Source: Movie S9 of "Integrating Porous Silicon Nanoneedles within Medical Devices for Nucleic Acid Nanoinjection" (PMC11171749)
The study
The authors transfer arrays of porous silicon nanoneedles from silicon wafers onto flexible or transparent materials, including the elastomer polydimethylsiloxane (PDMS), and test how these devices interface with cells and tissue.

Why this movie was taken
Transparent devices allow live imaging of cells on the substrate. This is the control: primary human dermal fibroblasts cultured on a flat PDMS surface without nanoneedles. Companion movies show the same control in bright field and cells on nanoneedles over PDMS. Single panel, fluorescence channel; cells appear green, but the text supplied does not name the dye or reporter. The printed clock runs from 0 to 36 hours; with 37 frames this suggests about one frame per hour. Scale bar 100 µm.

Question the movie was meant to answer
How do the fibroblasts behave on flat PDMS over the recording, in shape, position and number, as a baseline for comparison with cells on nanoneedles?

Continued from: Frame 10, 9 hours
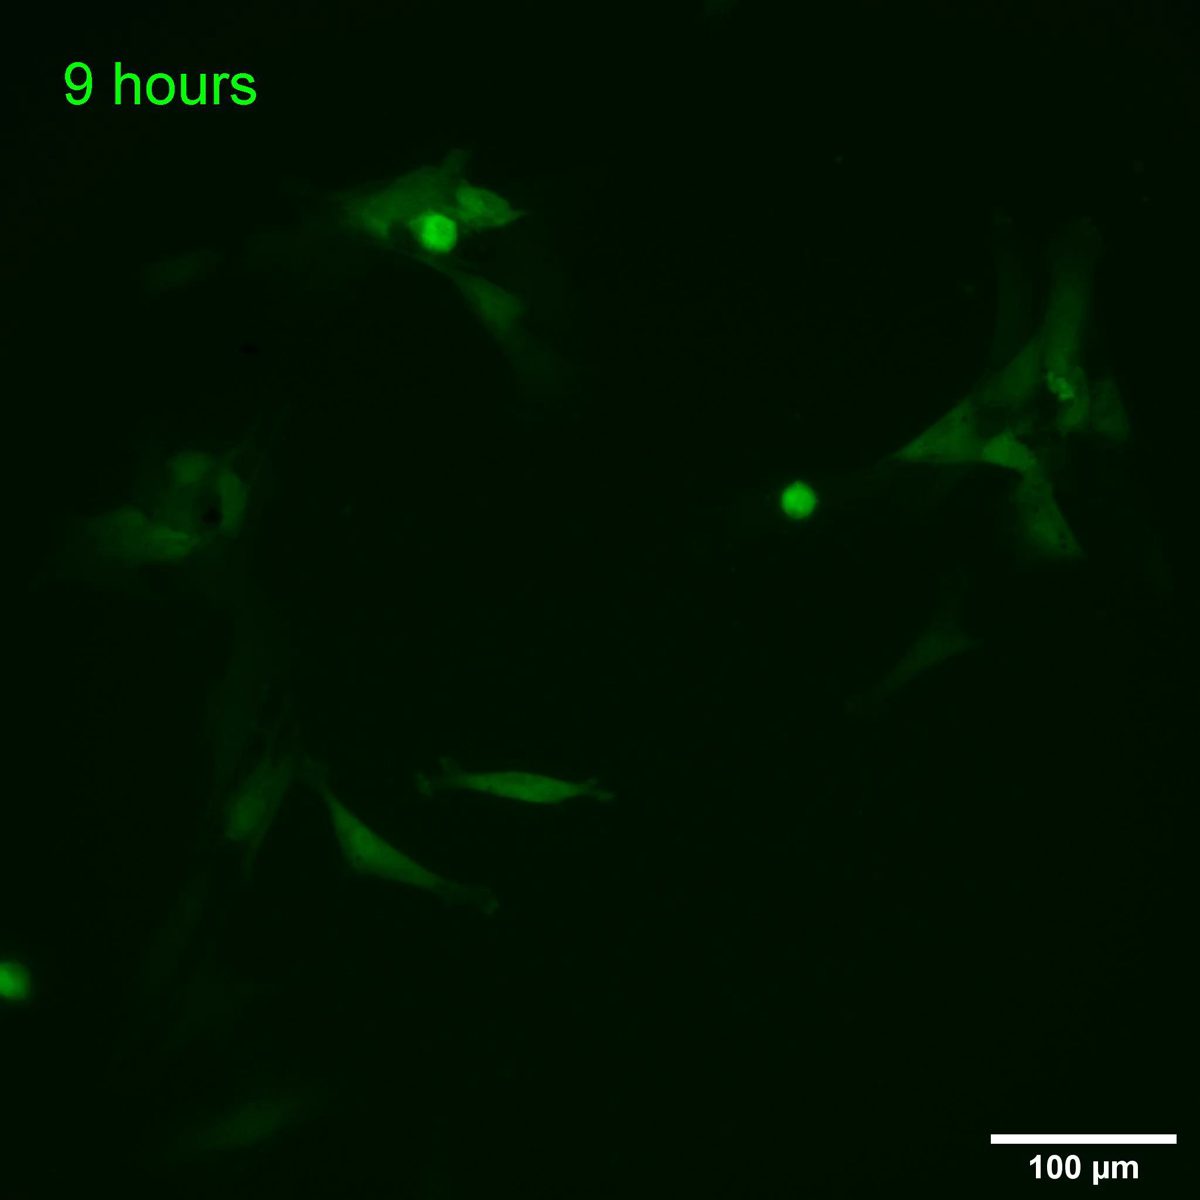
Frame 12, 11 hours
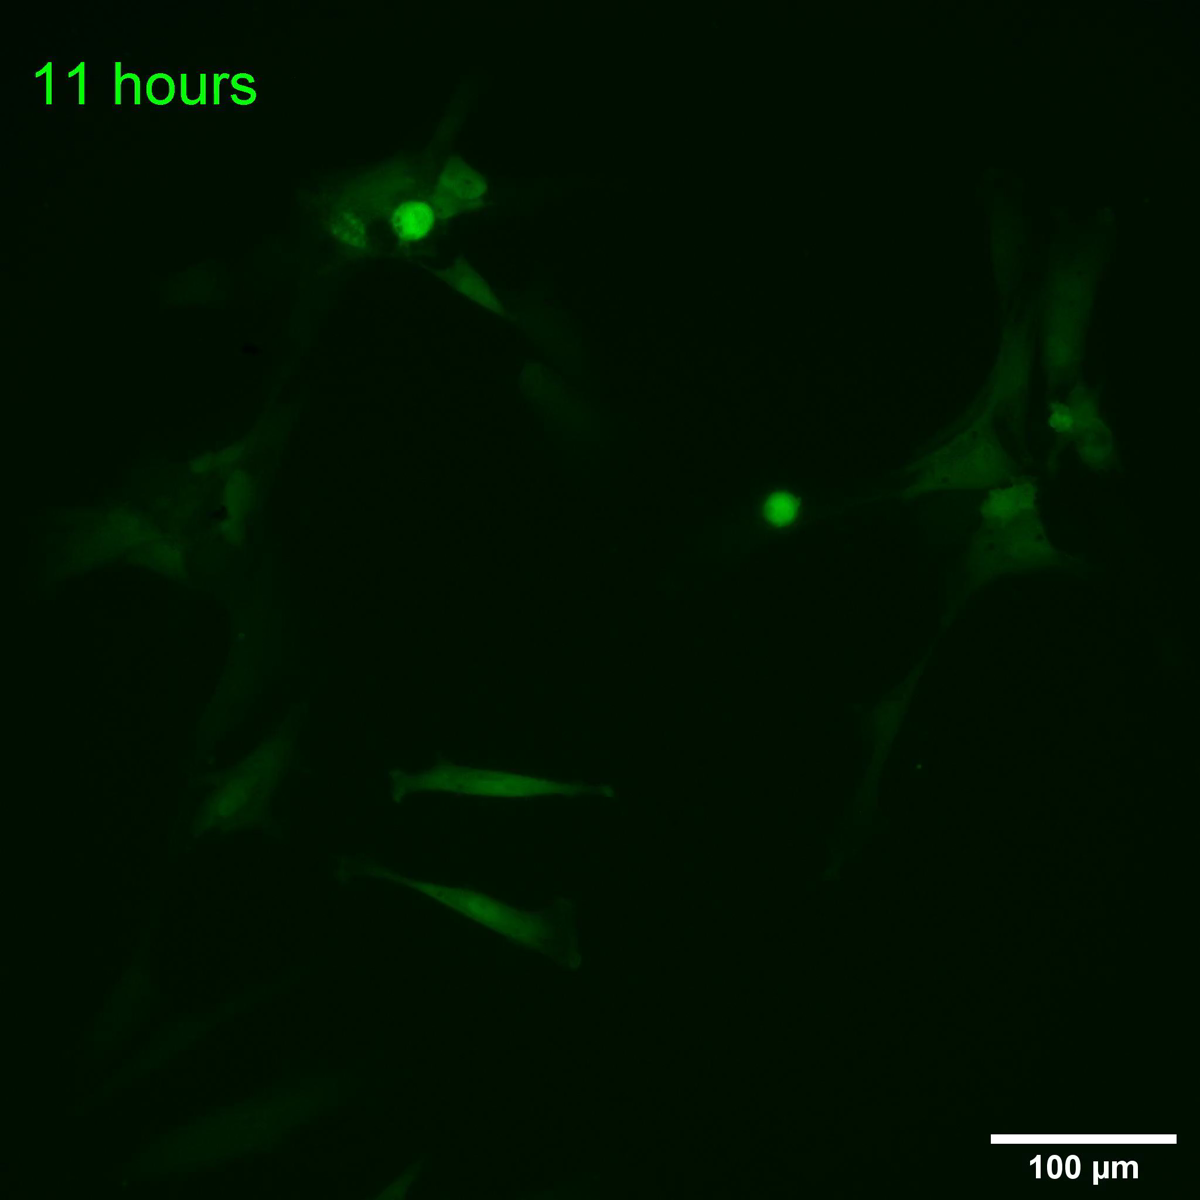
The best-spread fibroblasts are now crawling as polarised cells, each advancing its front before pulling the body after it. The lower-left spindle shows the order: its outer tip spread first, by 10 hours, then the cell body slid forward, about 70 µm over the two hours, leaving a thin tail behind a broad fan. Actin polymerisation probably drives the fan while myosin contraction brings up the rear. The mid-field spindle moves the other way, lengthening to about 120 µm; its body shifted about 20 µm while the trailing tip barely moved.

The faint spindle stretched and now appears to reach back to the right-hand group by a thin process. The left aggregate thinned further, and a faint strand extends from it toward the top group.

In the top group, a cell or overlying body rounded by 10 hours and became speckled, while its round neighbour acquired dark spots, possibly vacuoles. Stress or early death is possible, unproven without a viability marker. The isolated cell remains round; the edge cell has left the field.

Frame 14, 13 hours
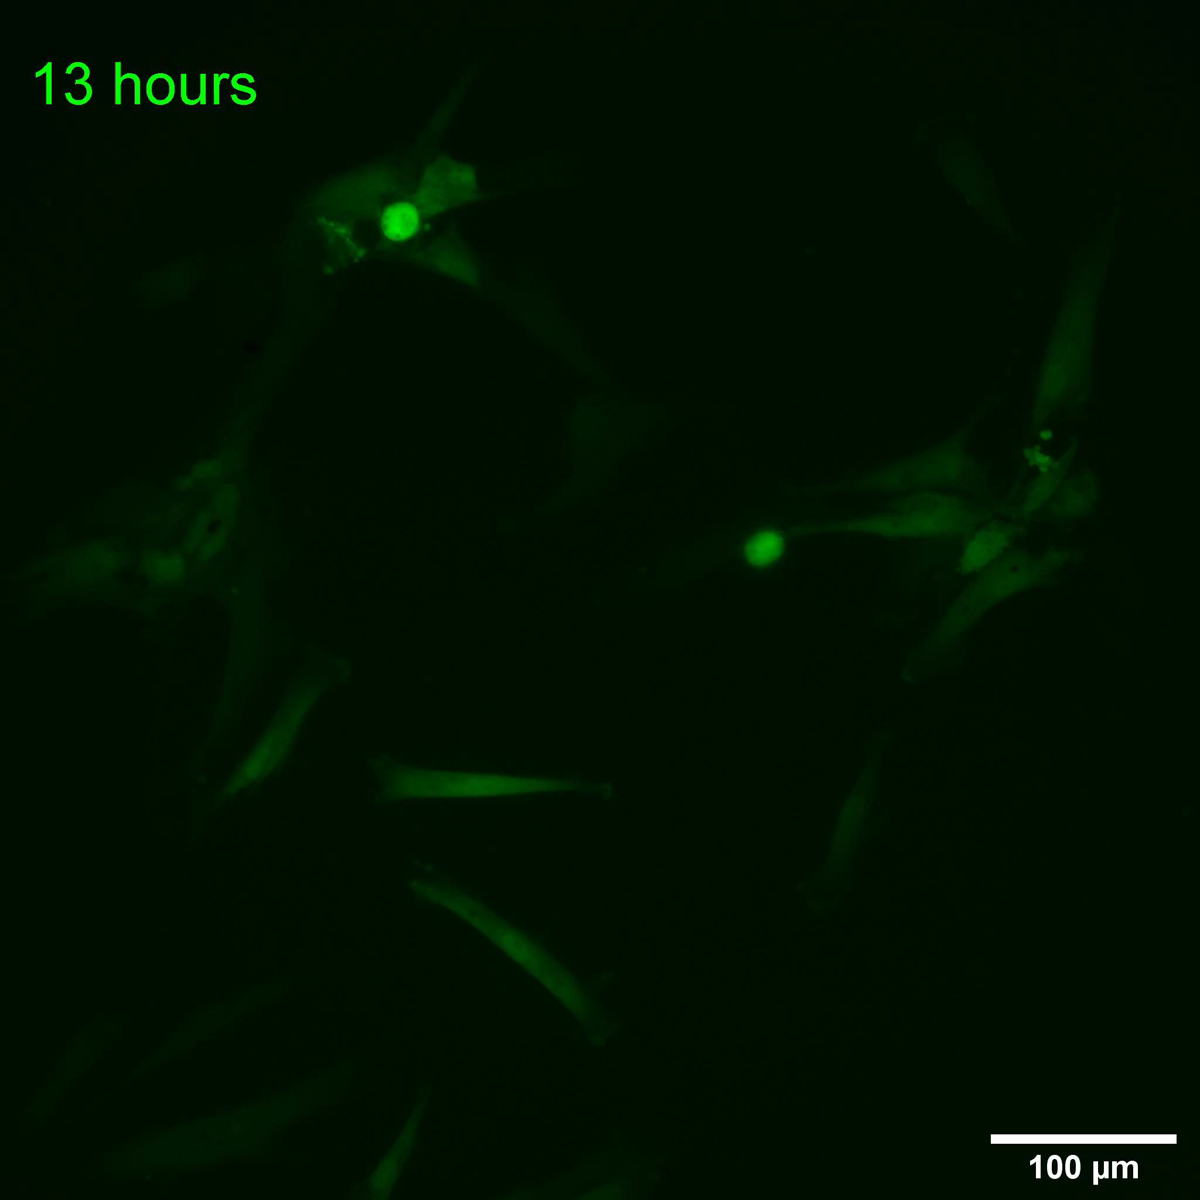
The fibroblasts are completing the rear half of the migration cycle: tails let go and cell–cell links part. The lower-left spindle kept its tail anchored until 12 hours while its front advanced, then pulled the tail in about 40 µm, leaving a few specks behind, probably torn-off membrane at old adhesions. The mid-field spindle forked its front at 12 hours and filled it into a fan by 13, yet its trailing tip still holds, so it stretches more than it travels.

In the right-hand group, one triangular body resolved into two tapered cells. The faint spindle below lost its link, and another cell separated at the top.

The granular cluster there and the speckled body in the top group broke into small puncta, strengthening the case for local cell death, though vesicles taken up by neighbours would look similar.

The isolated round cell moved about 23 µm together with the process reaching it, suggesting that it is tethered to or carried by a spread cell.

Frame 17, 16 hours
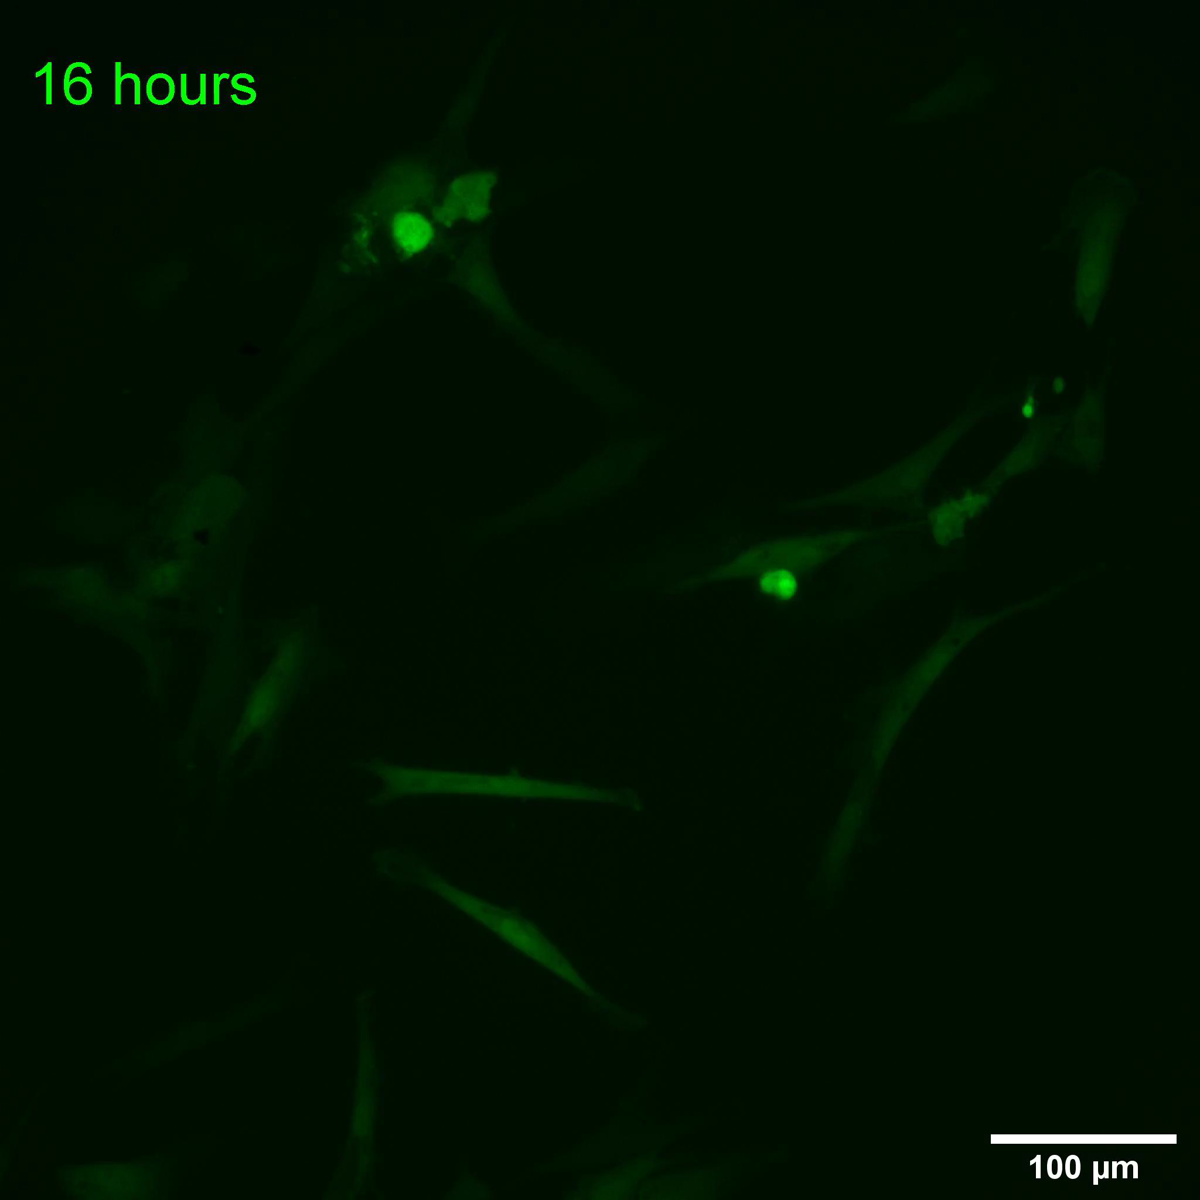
The fibroblasts keep crawling, but individual cells now stall, recoil and repolarise. The upper cell of the right-hand group held its tail until 14 hours, then lost about 50 µm of it within an hour and ended shorter behind a fanned front, as expected when rear adhesions yield to actomyosin tension. The lower-left spindle's body barely advanced: its former rear regrew a protrusion by 14 hours and now bears a faint fan, so its two ends probably compete to lead. The mid-field spindle also lengthened at both ends, to about 150 µm.

Below the right-hand group, one cell elongated until it met the faint spindle; the companion bright-field movie shows two separate cell bodies whose ends overlap.

The neighbouring tapered cell crawled about 75 µm past the isolated round cell, which moved only about 20 µm. That bright cell is therefore not its carrier, but the round cell had been lying on a different, fainter cell whose front reaches farther out, so carriage by that cell remains possible. The round cell budded by 15 hours and is now two-lobed in both fluorescence and bright field; blebbing or cytokinesis could explain this.

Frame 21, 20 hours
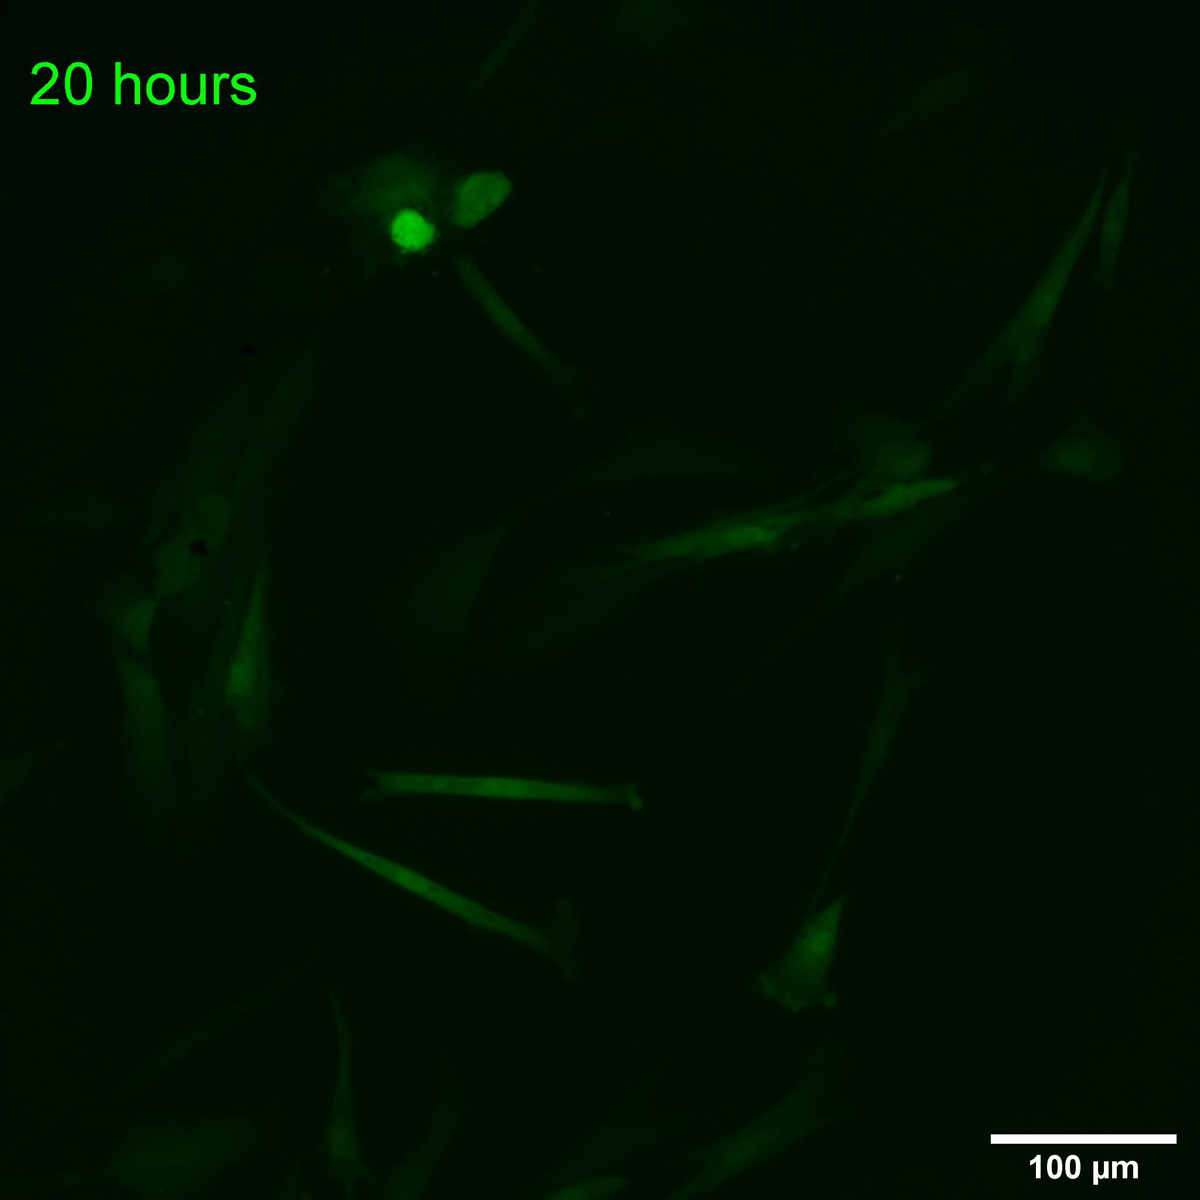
The fibroblasts are resolving conflicts of polarity and sliding past one another. In the lower-left spindle the former rear won: its fan kept advancing and stretched the cell to roughly 260 µm by 19 hours, its tip reaching the left group. The opposite end then recoiled about 50 µm, probably as its adhesions yielded to actomyosin tension. The mid-field spindle stayed anchored at both ends and did not travel, so its pulls are probably balanced.

Below the right-hand group, two parallel bodies were clear by 17 hours. The brighter, upper one spread a fan over its neighbour, then crawled about 130 µm past it with a broad front, leaving the faint partner behind, so these are two overlapping cells. One rough-edged body in that group smoothed into a spindle, suggesting a living cell.

The isolated round cell lost its bud by 19 hours, favouring blebbing over cytokinesis, then vanished by 20. Much of its label left the area within that hour, which argues against rapid spreading, and the companion bright-field movie shows a new compact clump of granules beside where it lay. It therefore probably lysed or collapsed and left a remnant on the neighbouring spindle. Debris puncta in the right-hand and top groups also disappeared, perhaps washed away or engulfed.

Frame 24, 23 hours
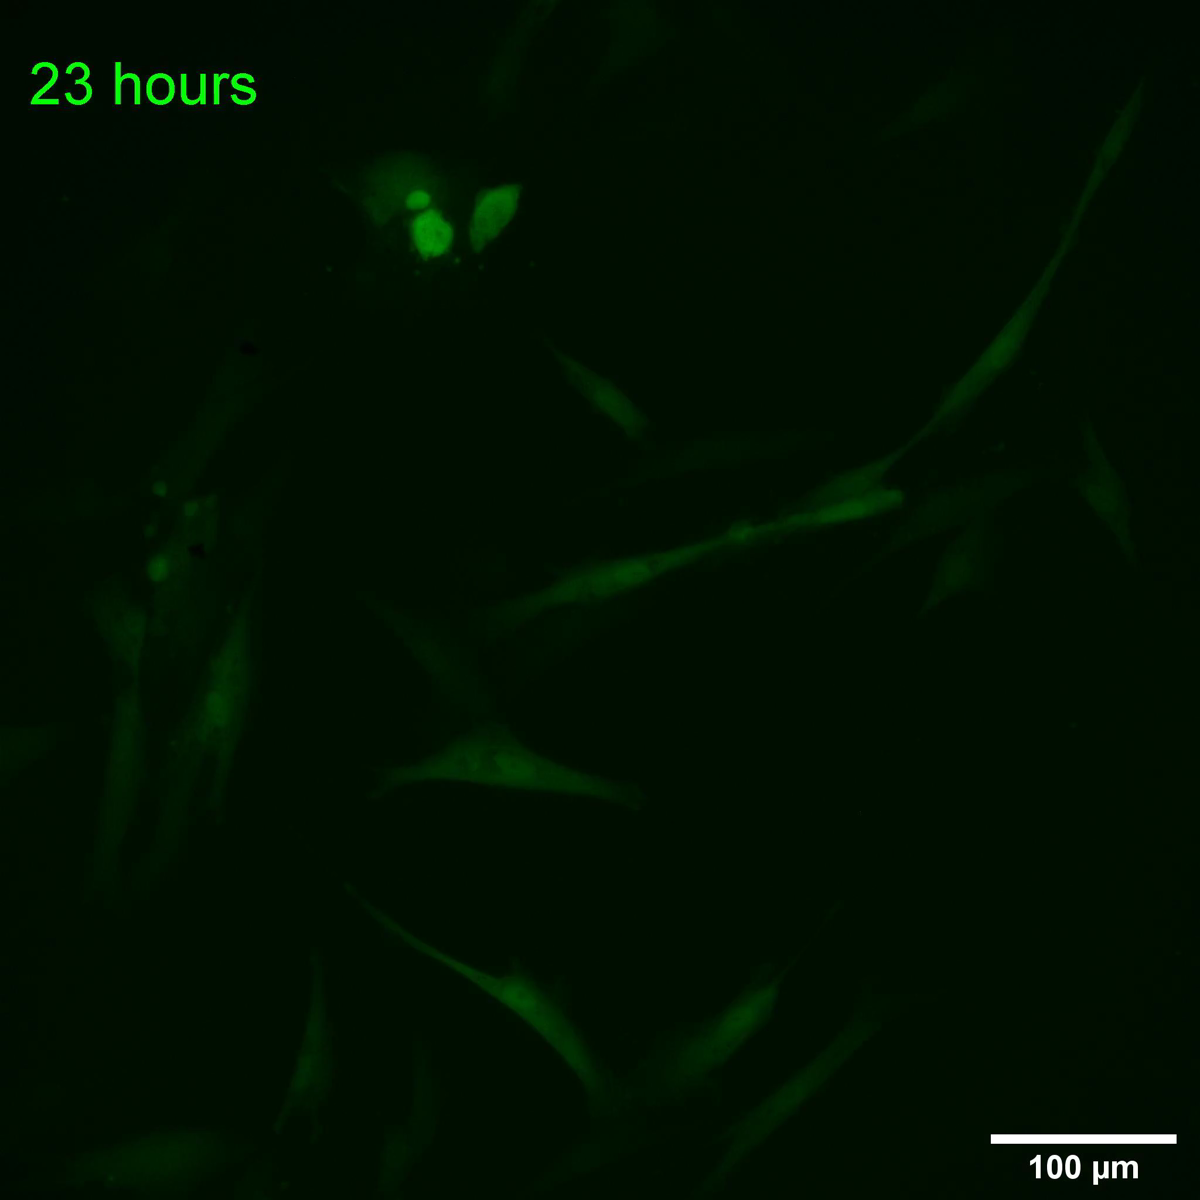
The fibroblasts are breaking out of their long-axis spindle state: they turn, release tails and open new fronts from their sides. The lower-left spindle steered its leading end downward and raised a short-lived side branch by 22 hours, then drew its tail in about 60 µm within the last hour, so a long-held rear adhesion probably yielded. The mid-field spindle kept both tips fixed but bulged sideways from 22 hours, just as a faint cell approached that flank. Contact might have triggered a lateral lamella, though overlap could add to the bulge.

The broad-fronted cell narrowed and crawled about 65 µm while its faint partner withdrew about 80 µm the opposite way, confirming two cells. On the right, spindles now line up nearly end to end, perhaps guiding one another by contact.

Cell loss also shows in both old aggregates. Over the left one, a smooth, moderately labelled lobe held its shape until 22 hours; by 23 it had shrunk and several bright round bodies, the largest about 12 µm across, had appeared at its margin, which fits a cell fragmenting or rounding up better than debris settling from the medium. The bright top-group cell budded by 21 hours, and its lobe persists, which fits fragmentation better than a brief bleb.

